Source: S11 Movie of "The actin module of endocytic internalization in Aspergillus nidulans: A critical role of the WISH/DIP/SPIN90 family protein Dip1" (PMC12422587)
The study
The authors label filamentous actin (F-actin) with fluorescent reporters in living hyphae, the tubular cells that grow at their tips. They follow actin structures over time in normal cells and in cells with altered endocytic or actin-regulating proteins.

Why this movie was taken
It is part of the basic description of F-actin in hyphae; no mutation or drug is named. Hyphae express Lifeact-GFP, a small F-actin-binding probe, and were filmed at 28°C as a 4D series (x, y, z, time). One panel, inverted grey: darker means more signal. The main hypha has its tip at the right; parts of other hyphae are also in view. According to the paper, dots are actin patches (sites of endocytosis), the strongly labelled zone just behind the tip is the endocytic collar, and elongated structures are actin cables or pieces of them. The printed clock (min:sec) runs from 00:00 to 06:50. The caption gives 0.2 frames per second, but the clock and number of distinct frames fit about one every 10 s. No scale bar.

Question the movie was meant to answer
How do the F-actin structures along a hypha behave over several minutes, and do any change position, in which direction and how far?

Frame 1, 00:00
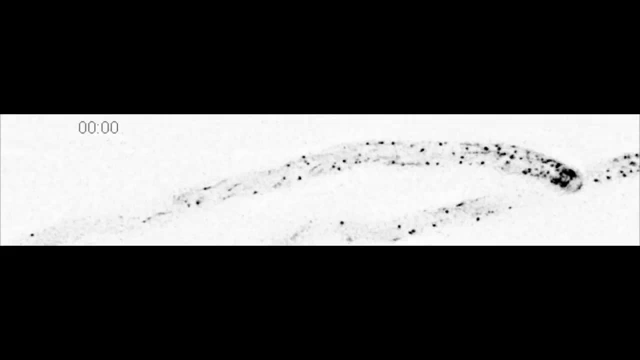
The hypha is a tube-shaped cell that extends only at its tip. In filamentous fungi generally, motors carry secretory vesicles toward the apex, with myosin V making the last stretch along actin cables nucleated by the formin SepA. Vesicle fusion there adds membrane and wall-building enzymes. Just behind, Arp2/3-branched actin drives endocytic pits inward, retrieving membrane and proteins for recycling to the tip and so keeping growth polarised. Lifeact-GFP marks both kinds of F-actin but reports neither exocytosis nor cargo directly.

At the start the main hypha is already strongly polarised. Its patches crowd into an endocytic collar whose cortical ring surrounds a paler core, while the dome ahead is nearly free of patches. A small crescent of F-actin lines the extreme apex, probably filaments assembled at the site of exocytosis. Farther back, patches thin out and many lie along the cell edges, as expected for endocytosis at the plasma membrane. Elongated cables or cable fragments lie mostly along the hyphal axis, including in the distal region where patches are sparse.

One time point cannot show growth or turnover. The series will test whether the collar advances with the tip, whether patches stay put or vanish, and whether any cables travel along the hypha.

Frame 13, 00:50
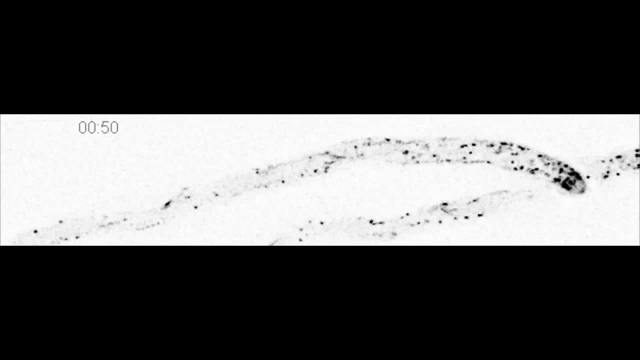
The tip is growing, and the endocytic collar advances with it. The apex moves forward by roughly a fifth of a hyphal width in 50 s while the dome ahead of the collar stays almost free of patches. The collar is therefore a maintained zone, not a fixed set of structures: its patches form a different arrangement at nearly every 10 s time point. New endocytic sites probably keep assembling at the front as Arp2/3 networks behind disassemble after internalisation. At this sampling, some patches may instead have moved, so lifetimes cannot be read directly.

Cables also remodel quickly. In the neighbouring hypha a long curved cable appears by 00:10, extends by 00:30 and has largely gone by 00:40. A shorter bar then lies farther along that hypha, but nothing shows that it is the same cable. In the distal main hypha, a short thick bundle is present at 00:40 and remains at nearly the same place at 00:50, so long-distance travel is not yet shown.

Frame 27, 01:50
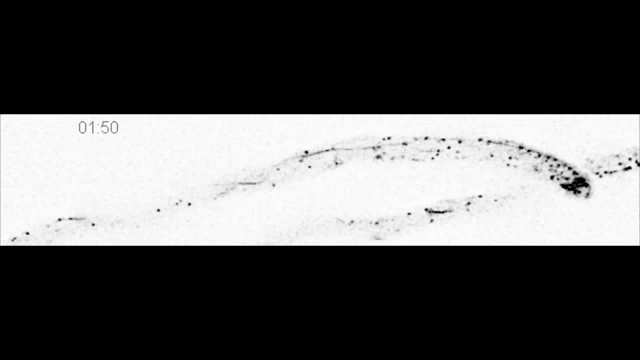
Elongated F-actin structures in the main hypha are now changing position, and they shift away from the growing tip. The distal bundle noted earlier moves rearward by about one and a half hyphal widths by 01:30 while stretching and thinning. A bar still farther back at 01:50 could be the same bundle, but continuity is lost at 01:40. A second cable nearer the tip shifts roughly three widths backward over the minute. The neighbouring hypha's bundle shows no consistent direction.

Motor-driven transport of cable pieces is probable, but rearward assembly with loss at the front could look the same. Growth alone cannot explain it: the apex advances only about a quarter of a width.

The collar keeps pace while its patches rearrange. At 01:50 its patches merge into streaks, perhaps from motion during z-stack acquisition.

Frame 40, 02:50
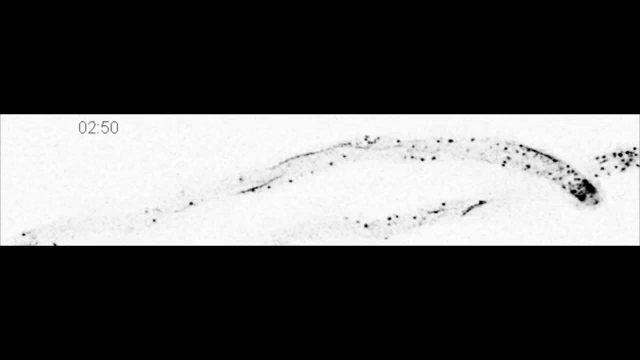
Cables in the main hypha now stream away from the growing tip together, which makes coordinated rearward movement more convincing than isolated displacement. From 02:00 to 02:50 a mid-hyphal cable shifts back by roughly one and a half to two widths, slanting across the cell. The bar behind it also moves rearward while fading. The farthest cable slides back, brightening and then thinning, until it is lost near the field's edge by 02:50.

The middle cable keeps a faint filament extending tipward, so it may be the dense rear of a longer cable, not a free fragment. In yeast, formin assembly at the growth site pushes cables rearward; that, motor pulling or both could act here.

The neighbouring hypha's bundle now shifts mostly the opposite way, with weak continuity after 02:20 and its polarity unclear.

The tip advances nearly half a width. Its collar keeps pace and the apical F-actin spot fluctuates, consistent with continual reassembly.

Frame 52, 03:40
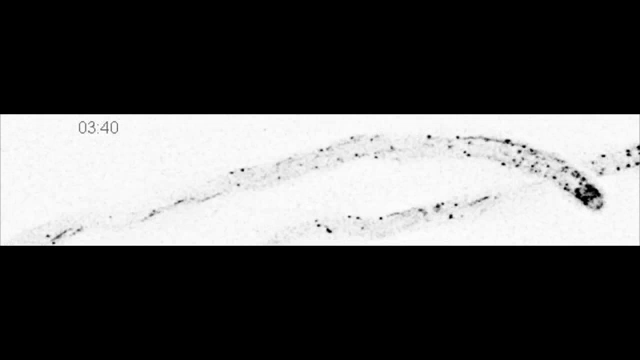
Rearward flow of cables continues in the main hypha, but not every bundle takes part. The mid-hyphal cable slides back about two widths between 02:50 and 03:40, thinning as it goes. A fainter strand, visible behind it by 03:10, moves much less, and by 03:30 the two form an almost continuous line; at 03:40 the cable's original position is empty. The cable has therefore closed on a slower strand, so the pieces do not simply ride one uniform stream. A cortical cable just behind the collar also shifts back one to two widths, suggesting that the flow begins close to the growth site.

The bundle at the field's edge behaves differently. It stays at the edge until about 03:20 and by 03:40 has shifted roughly half a width toward the tip, so a motor or an assembly site of the opposite orientation may act there. The neighbouring hypha's bundle forks, disappears by 03:10 and is replaced by other filaments, favouring turnover there.

The tip advances about a fifth of a width. Its collar changes from a rear-opening arc to lengthwise streaks to a patchy ring, while F-actin persists at the apex, so both zones are maintained as their structures rearrange.

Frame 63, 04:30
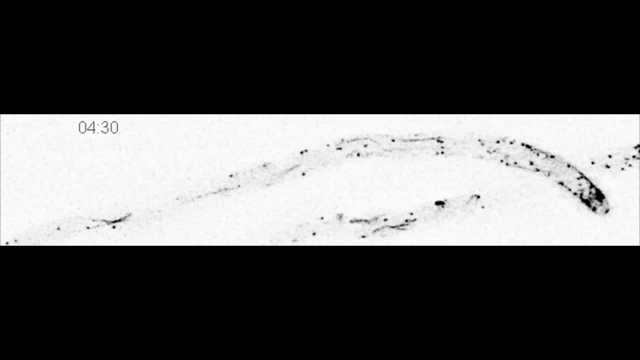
The main hypha now gives clearer evidence that cables travel as units. The cortical cable behind the collar moves about two and a half hyphal widths away from the tip in 50 s, both ends shifting. This favours transport of a whole piece over rearward elongation alone, although assembly balanced by loss could still mimic it.

The mid-hyphal strand also moves back about two widths, becoming a forked, denser bundle, perhaps as filaments gather or overlap. The bundle near the field's edge goes the opposite way: it keeps drifting toward the tip, by most of a width, as it shrinks to a faint remnant by 04:10. Cable pieces in one hypha can therefore move in both directions, while this one is also being lost.

By 04:30 another cortical cable extends back from the collar, probably newly assembled near the tip, so supply there may sustain the rearward flow.

In the neighbouring hypha a compact F-actin body takes shape near the cortex. A small ring-like group lies there at 03:50, and from 04:10 a dense mass holds that place while the surrounding cables rearrange without clear net direction.

The tip advances about a third of a width with its collar. Apical F-actin fades at 04:10 and returns.

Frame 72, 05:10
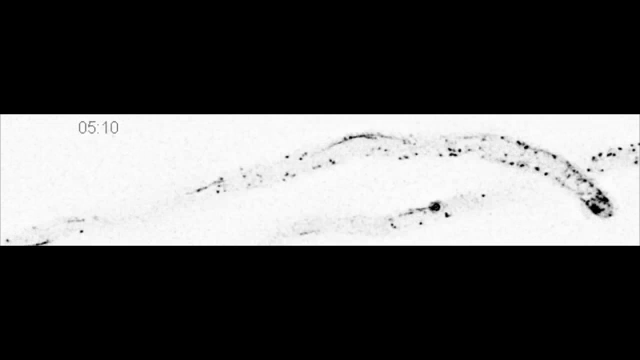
Cables are now leaving the collar region and entering the rearward flow, which supports the suggested supply from near the growth site. The cortical cable that touched the collar at 04:30 lengthens backward by 04:40, then its collar end disappears. Faint strands two to three hyphal widths behind it by 05:10 probably continue it, though thinning makes identity uncertain. Because the collar end is also lost, release and transport or disassembly there are both possible.

The farthest bundle moves back about two and a half to three widths in 40 s, loses its fork and reaches the field's edge by 05:10. The cortical cable nearer the tip shifts back about two widths and thickens at the bend, perhaps by overlapping filaments already there. Between these two, a separate cable piece is clear by 05:00 and moves the other way, almost one width toward the tip by 05:10. A faint strand there had been drifting rearward until 04:40, but it is nearly lost at 04:50, so whether it turned round or a new piece formed is open.

The neighbouring hypha loses most of its cables, while its compact F-actin body stays nearly fixed, looks ring-like at 04:50 and then has a cable ending at it. Its identity is unclear.

The tip advances about a fifth of a width with its rearranging collar.

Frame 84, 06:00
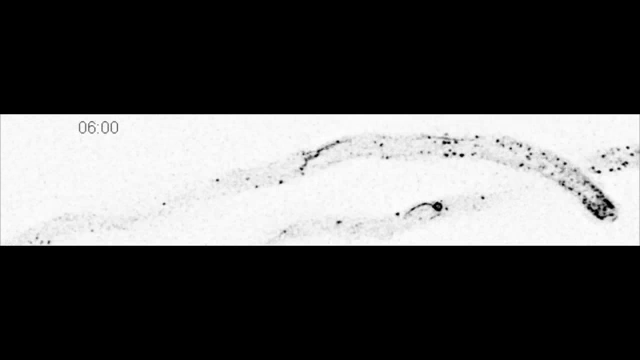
Opposing cable movements now meet in the main hypha. The separate piece behind the bend keeps moving toward the tip, shifting a little over three hyphal widths between 05:10 and 05:50 while remaining a short, recognisable rod. It is not the farthest bundle returning, because that bundle is six widths farther back and leaving the field when this piece is already under way. Over the same time the cable at the bend keeps sliding back, its dense part by one to two widths. By 05:50 the two meet or overlap, and at 06:00 a shorter, kinked cable slants across the cell there. Pushing from the growth site alone would not explain tipward movement. Myosin acting on filaments of opposite polarity, or an assembly site behind the piece, could, and the movie does not separate these.

A patch cluster across the mid-hypha, evident since about 04:30, holds its place as the tip grows away from it, while individual patches rearrange. It is possibly a maintained endocytic site or a septum.

In the neighbouring hypha, the compact body again looks ring-like and stays nearly fixed, with a cable arching from it from 05:30, so it may be an anchor or assembly site.

The tip advances about a fifth of a width, and its collar keeps pace.

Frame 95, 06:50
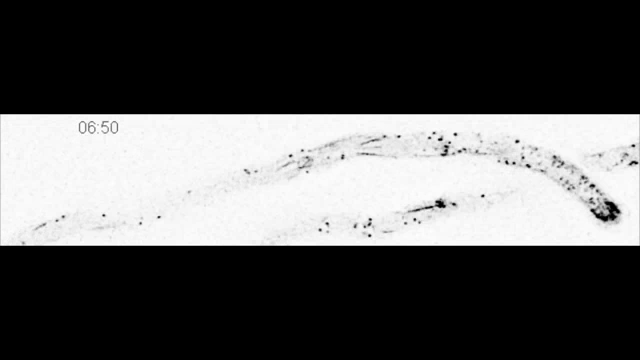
The joined cable in the main hypha first contracts or loses its ends, then comes apart. The kinked cable, over one and a half widths long at 06:00, is reduced to a dense knot less than one width long by 06:20, loosens into a tangle by 06:30, and by 06:50 is several fine strands. Throughout, it drifts back by no more than about half a width, so the meeting point has nearly stalled. Filaments are probably being unbundled, severed or rearranged there, possibly by motors pulling both ways.

Nearer the tip, rearward flow resumes. A long, thin cable is clear by 06:30 between the collar region and mid-hypha, and its tipward end then recedes about two widths, although loss at that end could contribute. It passes the mid-hyphal patch cluster, which still holds its place. Behind the cluster, two short cables lie along opposite sides of the cell by 06:40 and both shift back about half a width by 06:50.

In the neighbouring hypha, the cable changes from arched to straight while one end stays at the nearly fixed compact body, strengthening the case for an anchor or assembly site.

The tip advances about a fifth of a width or less. Its collar ends as a dense, rear-opening cup, with no separate apical crescent resolvable. Over the whole movie, the collar follows growth while cables travel several widths, mostly but not always rearward.

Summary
The hypha grows by inserting membrane and wall material at its apex, while endocytosis just behind probably retrieves material for reuse; Lifeact-GFP shows only the F-actin side of this. From 00:00 to 06:50 the tip advances about two hyphal widths. The endocytic collar keeps a constant distance from it, although its patches rearrange almost every 10 s, so the zone persists while its parts are replaced or moved. Apical F-actin fluctuates, as at 04:10, and is not separately resolvable at the end.

Cables behave differently. From about 01:00 they shift mainly away from the tip; one cortical cable can be followed with fair continuity from behind the collar at 02:50 to the bend at 05:50. Cables extending from the collar at 04:30 suggest supply from near the growth site. In A. nidulans, tropomyosin photoconverted at the tip moves away along cables as filaments assemble there (PMC4860496), and captions of the paper's companion movies call basipetally moving pieces "actin worms" and report none in sepA1 formin-mutant hyphae at 37°C. Flow is not uniform: two pieces move tipward, one near the field's edge (03:20–04:10) and one farther forward (05:00–05:50). The second meets the rearward cable, and the joined structure shortens, stalls and loosens by 06:50. Motor pulling, assembly pushing, or both could drive these movements.

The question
The movie answers most of it. Elongated F-actin structures do change position, mostly rearward. Typical shifts are one to three hyphal widths per minute; the cortical cable moves about two and a half widths from 03:40 to 04:30, roughly eight times the tip's advance over that interval, and some seven to eight widths over three minutes. Growth cannot explain this. Movement also occurs toward the tip: about one width for the edge bundle and about four widths in 50 s for the piece seen from 05:00. The collar follows the tip throughout, whereas a mid-hyphal patch cluster stays put from about 04:30. Individual patches cannot be tracked at 10 s intervals. Cable identity is sometimes lost, so transport is not always separable from assembly and loss, and distances lack a scale.

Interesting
1. A cable piece travels toward the tip, meets an oncoming cable, and the joined structure stalls and comes apart (05:00–06:50). Opposing motors or mixed filament polarity could be responsible. Confidence in the tipward movement is high, in the piece's origin and the mechanism low. A companion-movie caption describes worms moving both ways in an srv2Δ cell. Faster imaging with photoconverted cables, plus conditional loss of myosin II (MyoB) or myosin V, would test it.

2. The neighbouring hypha builds a compact, sometimes ring-like F-actin body from about 04:10, with cables ending at it from 05:00. It could be an anchor, an assembly site or an early septal structure; in A. nidulans MyoB strings coalesce into septal rings (PMC3281053), and in Neurospora an actomyosin tangle condenses into one (PMC4011870). It covers only part of the cell's width, so it is not evidently a complete septal ring. I am confident it is nearly stationary, unsure of its identity. Co-imaging SepA, tropomyosin and MyoB, then checking for a septum, would distinguish these.

3. A patch cluster across the main hypha, six to seven widths behind the tip, holds its place from about 04:30 while its patches rearrange and a cable passes. It may be a subapical endocytic site, perhaps at a septum. Confidence is moderate for persistence, low for function. Wall staining, with endocytic markers such as SlaB and AbpA, would test it.

